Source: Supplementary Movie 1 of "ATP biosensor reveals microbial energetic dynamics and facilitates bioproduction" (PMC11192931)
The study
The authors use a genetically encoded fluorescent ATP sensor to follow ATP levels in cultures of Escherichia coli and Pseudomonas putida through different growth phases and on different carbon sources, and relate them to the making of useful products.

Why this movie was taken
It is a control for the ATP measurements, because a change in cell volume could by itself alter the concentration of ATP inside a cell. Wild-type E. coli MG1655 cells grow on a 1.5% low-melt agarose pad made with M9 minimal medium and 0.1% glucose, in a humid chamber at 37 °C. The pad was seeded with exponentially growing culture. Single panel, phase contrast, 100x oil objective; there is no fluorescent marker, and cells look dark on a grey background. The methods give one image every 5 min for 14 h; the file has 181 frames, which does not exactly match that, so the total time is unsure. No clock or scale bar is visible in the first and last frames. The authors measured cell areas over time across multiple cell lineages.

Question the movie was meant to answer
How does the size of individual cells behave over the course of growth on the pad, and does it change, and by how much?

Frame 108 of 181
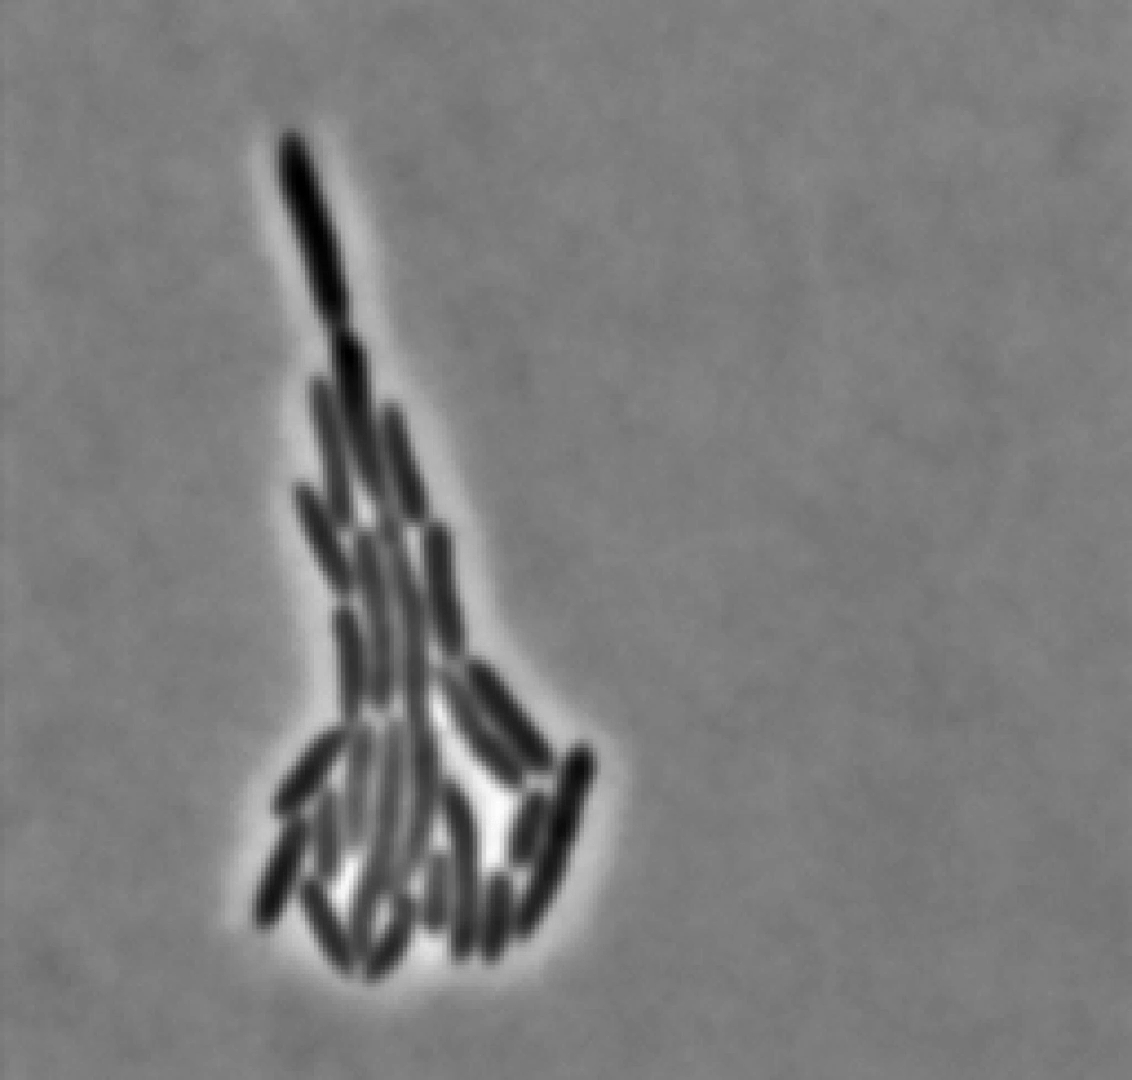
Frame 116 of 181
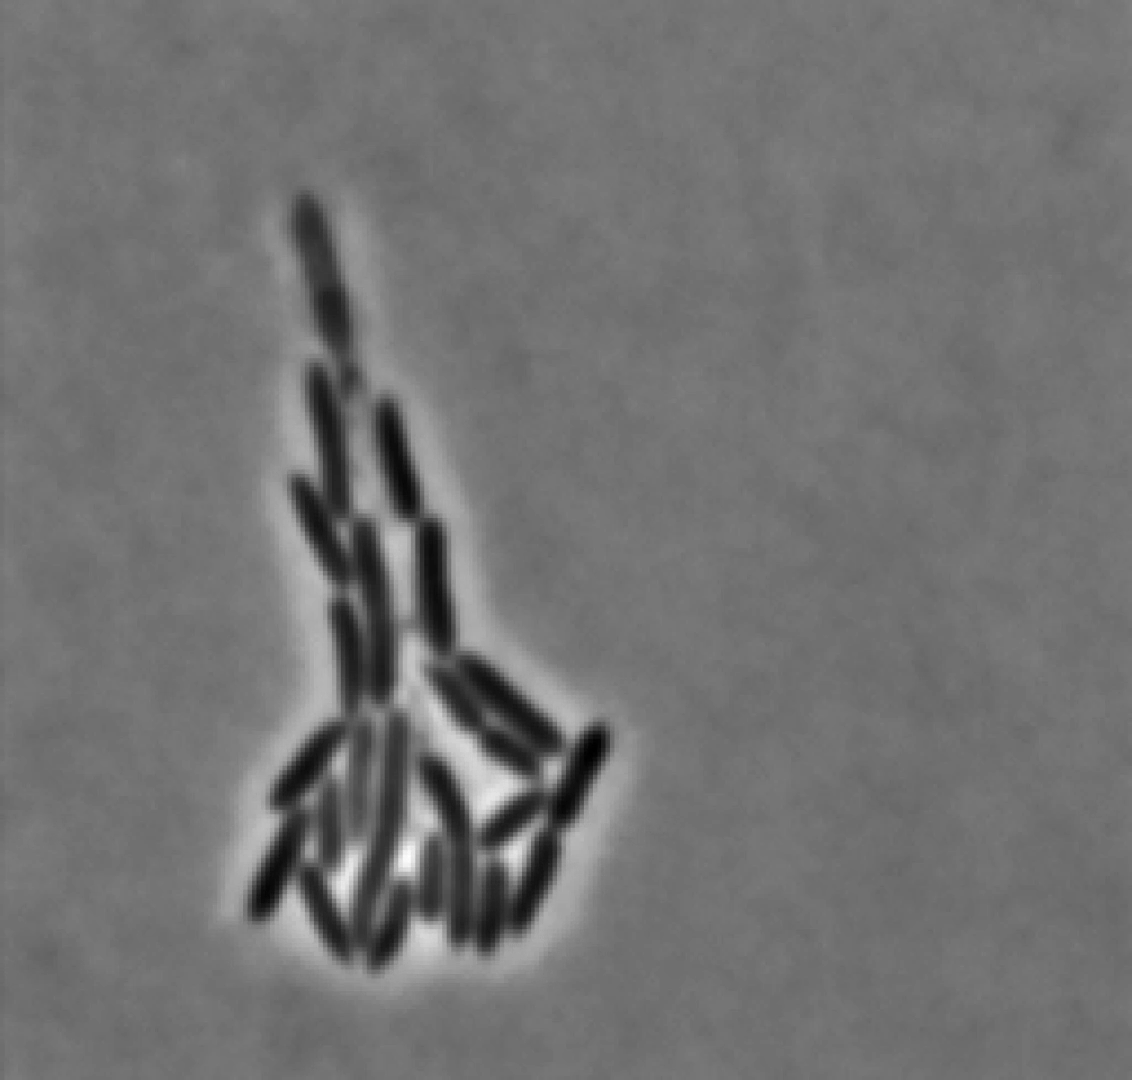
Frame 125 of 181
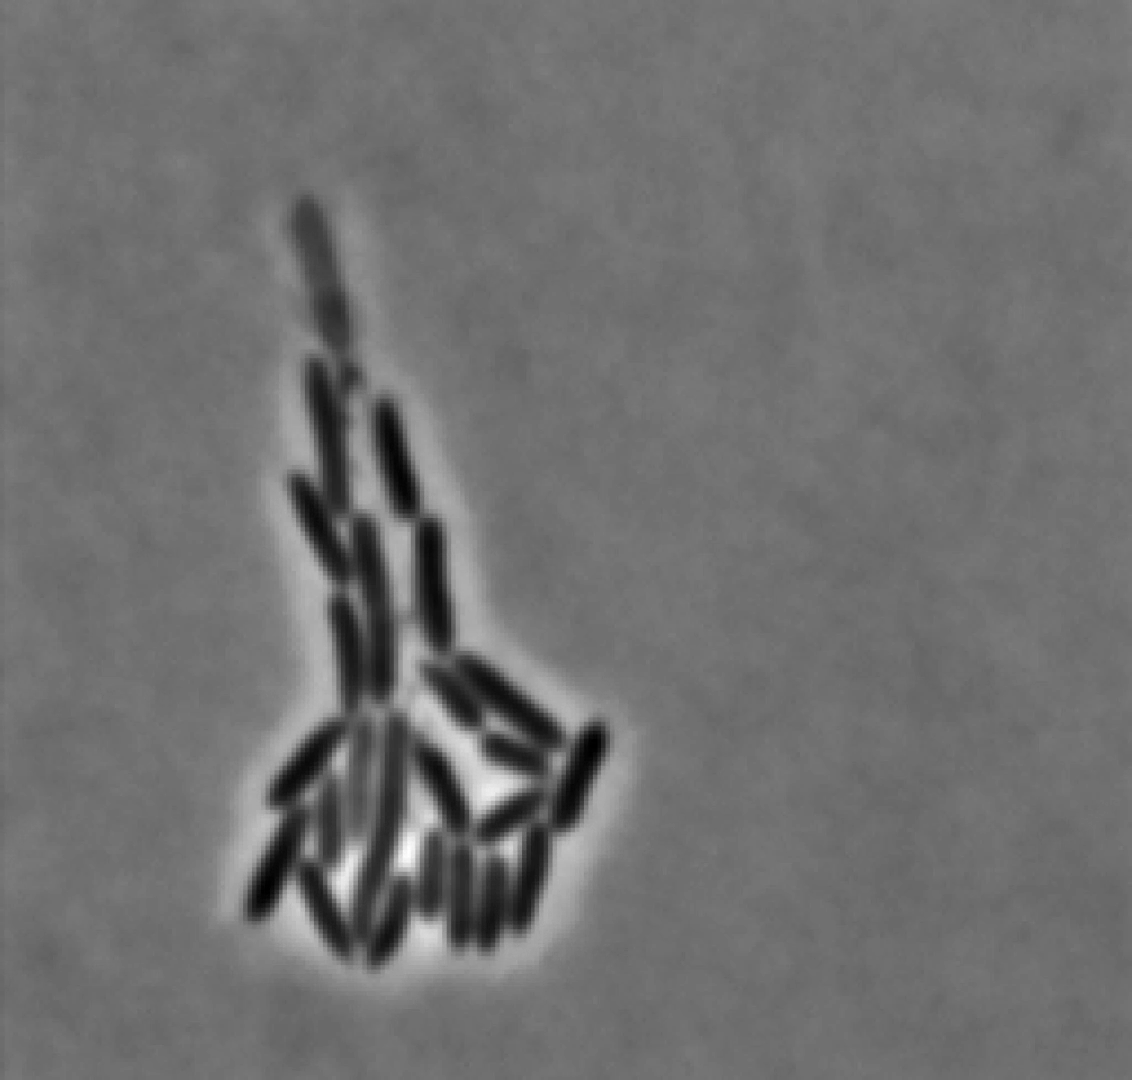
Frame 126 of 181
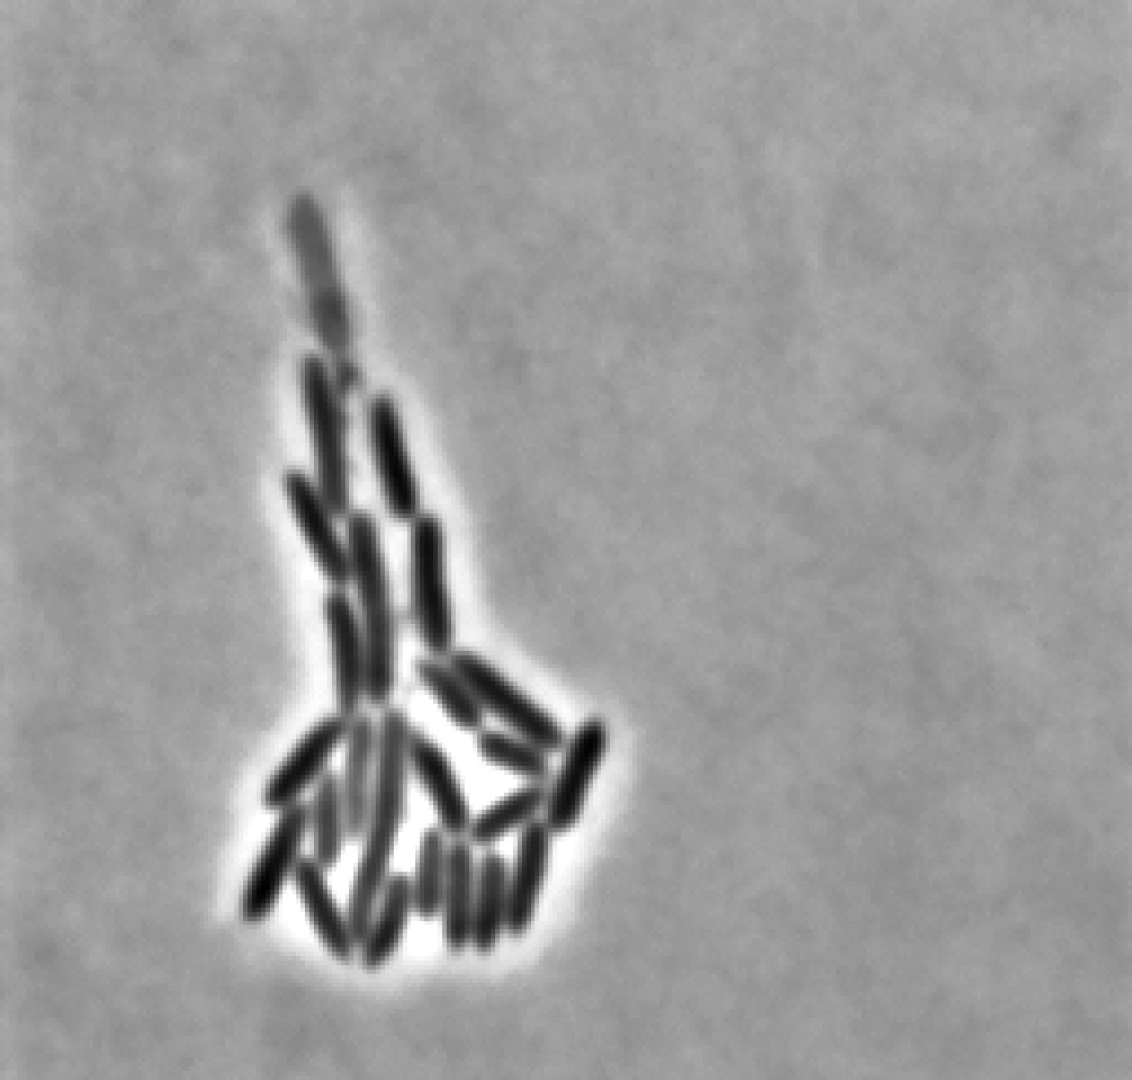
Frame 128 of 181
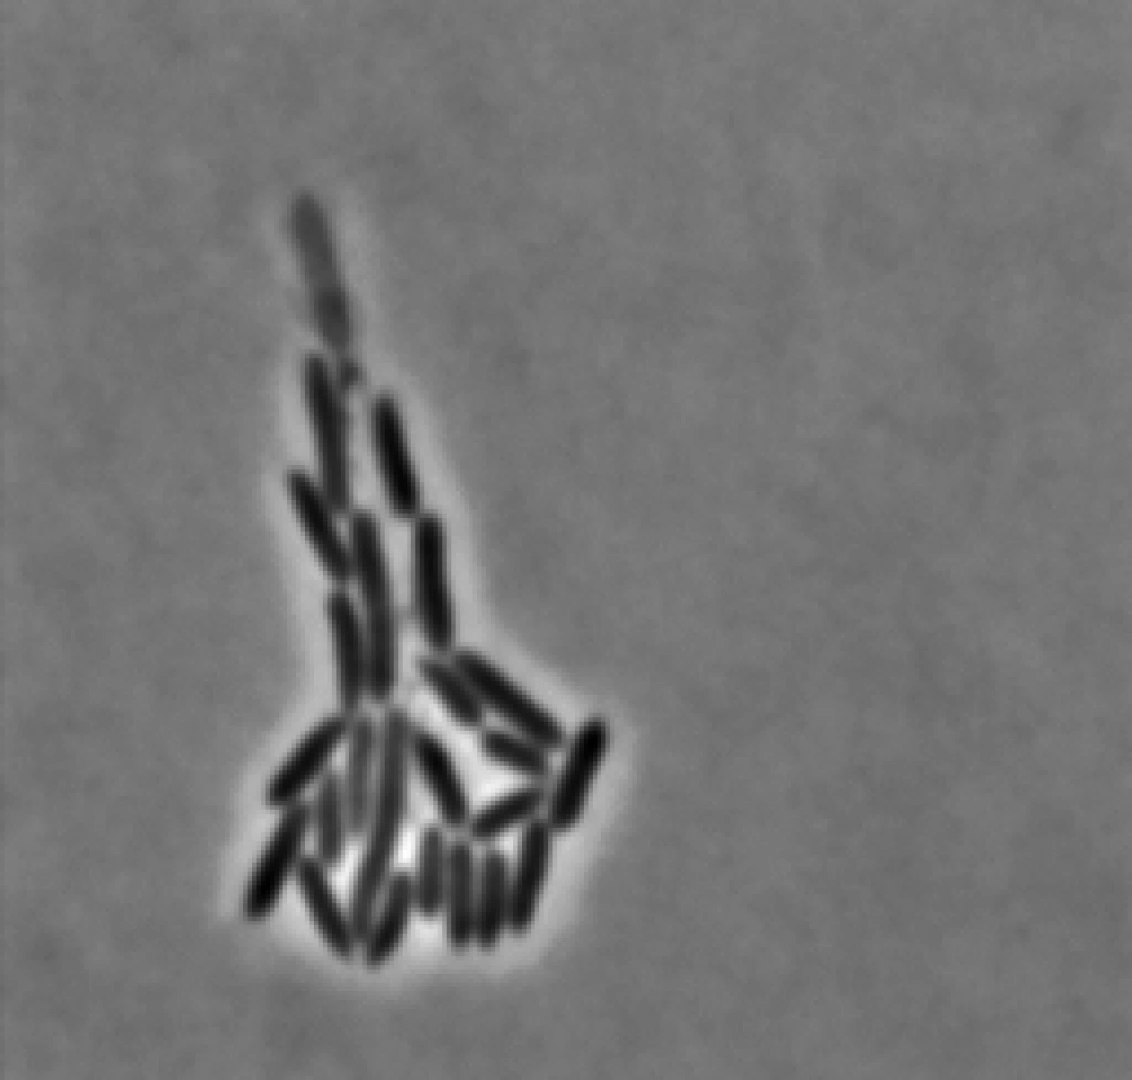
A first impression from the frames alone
The chain loses phase density in steps, with a one-frame loss and recovery at its tip. The frame-by-frame notes record that the tip segment lost about half its density at frame 110, with a sharp limit at the junction below. It regained most of it at 111 while the inner rod paled, and the whole chain was pale by 113. The sheets show an intact dark chain at 109 and a pale one at 114. Lysis is normally one-way, so a true recovery would be unexpected. One guess is that cytoplasm moved between compartments still joined by an incompletely closed septum. A reversible plasmolysis or water-flow event before rupture, or a brief tilt or focus change of the tip alone, could give the same sequence. At 5 min per frame these cannot be separated.

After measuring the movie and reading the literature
Emptied bacterial tip regains density from its neighbour
Once, in one untreated E. coli colony, the pale emptied end cell of a chain became dark again within one frame just as the whole filament attached to it paled, and two frames later both emptied, which suggests (but does not prove) that the wall between them gave way and the filament's contents flowed into the empty cell.

This rests on one event in one chain, and the test that would settle it, cytoplasmic GFP with a membrane dye at second-scale intervals, cannot be run on this movie. The transfer below is an inference; the sequence of paling and darkening is seen.

Late in the growth of this untreated microcolony a tip cell (A) stuck out of the colony, joined at a narrow waist to a very long rod (B) in the bundle below. The pixels confirm the first reader's sequence. A's core went from nearly black (0.02 of background) to 0.55 at frame 110, back to 0.08 at 111, then to 0.43 at 113. At 110 the paling was even along A and stopped sharply at the junction, beyond which B was still black. Edge sharpness did not change, and registered surroundings support the frame order. Focus, tilt and shuffled frames are poor explanations.

The telling fact is B. At the step when A darkened, B paled in 11 of 11 bins along its 540 px, about seven times the scatter of earlier steps; a measurement that tolerates sideways shifts agrees. Of 11 neighbours, 9 became darker and 2 hardly changed. The junction moved about 18 px towards B while the neighbouring pole measured moved the other way, and A probably lengthened. All of B then vanished between 112 and 113, when A also paled again.

A cell that becomes denser and longer must gain dry mass, so water movement alone fails. The best reading is that A lysed behind a closed septum, which then failed under B's one-sided pressure and let B's cytoplasm into A's envelope. This supports the reader's cytoplasm movement but not a septum already open, since B stayed dark at 110.

Three things weigh against it or weaken it. B's lower end had begun to withdraw at 110, before A regained density. An apparently exact balance of gain and loss depends on the zero level: B's loss is 93-186 px-equivalents against A's gain of 67-95. A's pre-lysis blackness is clipped. Independent leakage of B and recovery of A therefore remains possible.

The passages of the paper found by keyword and Supplementary Fig. 4, the only figure of this experiment, treat only cell size. The nearest paper opened, on beta-lactam lysis, describes rupture and turgor loss. Ten searches found no emptied cell refilled by its attached sister, which remains the new part, as a single case.

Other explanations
1. Independent events (about 18%): A partly recovered by itself while B separately began to leak. For: B's lower end starts to withdraw at f110, and B may have lost more than A gained. Against: A regained about half of its original contrast in one frame, which needs a source of dry mass, and B paled at that same step.
2. Septum open but temporarily plugged, with later flow (about 9%). For: a visible tapered junction. Against: B did not pale measurably when A emptied. This also involves transfer from B to A.
3. Reversible plasmolysis or water flow (about 3%). Water loss would make A darker and shorter; at f110 it was paler and shorter. Water gain would lengthen it.
4. Focus, tilt, codec or frame-order fault (about 5%). Edges stay sharp, A is evenly pale, 0 of 11 neighbours pale comparably and the order is consistent.
The cause of the first lysis (mechanical stress near the f108 buckling, prophage or SOS, wall defect) cannot be told.

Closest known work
Nearest opened: PMC8372035 (passages), mechanics of beta-lactam lysis of E. coli. Same: pressure-driven rupture, solute leakage and turgor loss. Differs: drug-treated; the passages read have no refilling of a lysed compartment by an attached one.
PMC5509375 (passages): LL-37 permeabilises septating E. coli early, and loss of periplasmic GFP coincides with moderate shrinkage. Same: vulnerable septating cells, shortening. Differs: added peptide; no regain of density in the passages read.
PMC10333910 (keyword passages; abstract): longer beta-lactam filaments lyse more often. Differs: nothing on compartments found.
PMC7082316 (abstract only): filamentation then lysis.
What is left as new: one case of an emptied cell regaining density while its attached partner pales. Ten searches found no such report, but they cover titles and abstracts only.

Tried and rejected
An automatic centre-line kymograph slipped onto neighbours below y=385 and was discarded; B was remeasured along the f113-f112 loss track and again allowing sideways shifts. The constriction finder misplaced the f110 junction at y=310 because A was too pale; B's pole was used. The apparent exact balance (95 against 95 px) did not survive a change of zero level and is withdrawn as evidence of equality. In a check the left neighbour's pole readout jumps to the window edge and was not used. A scan for one-frame paling ranked f157 above f110, but f157 is an image jump. Grey patches near the junction at f109-110 could be leaked material or halo and were not used.

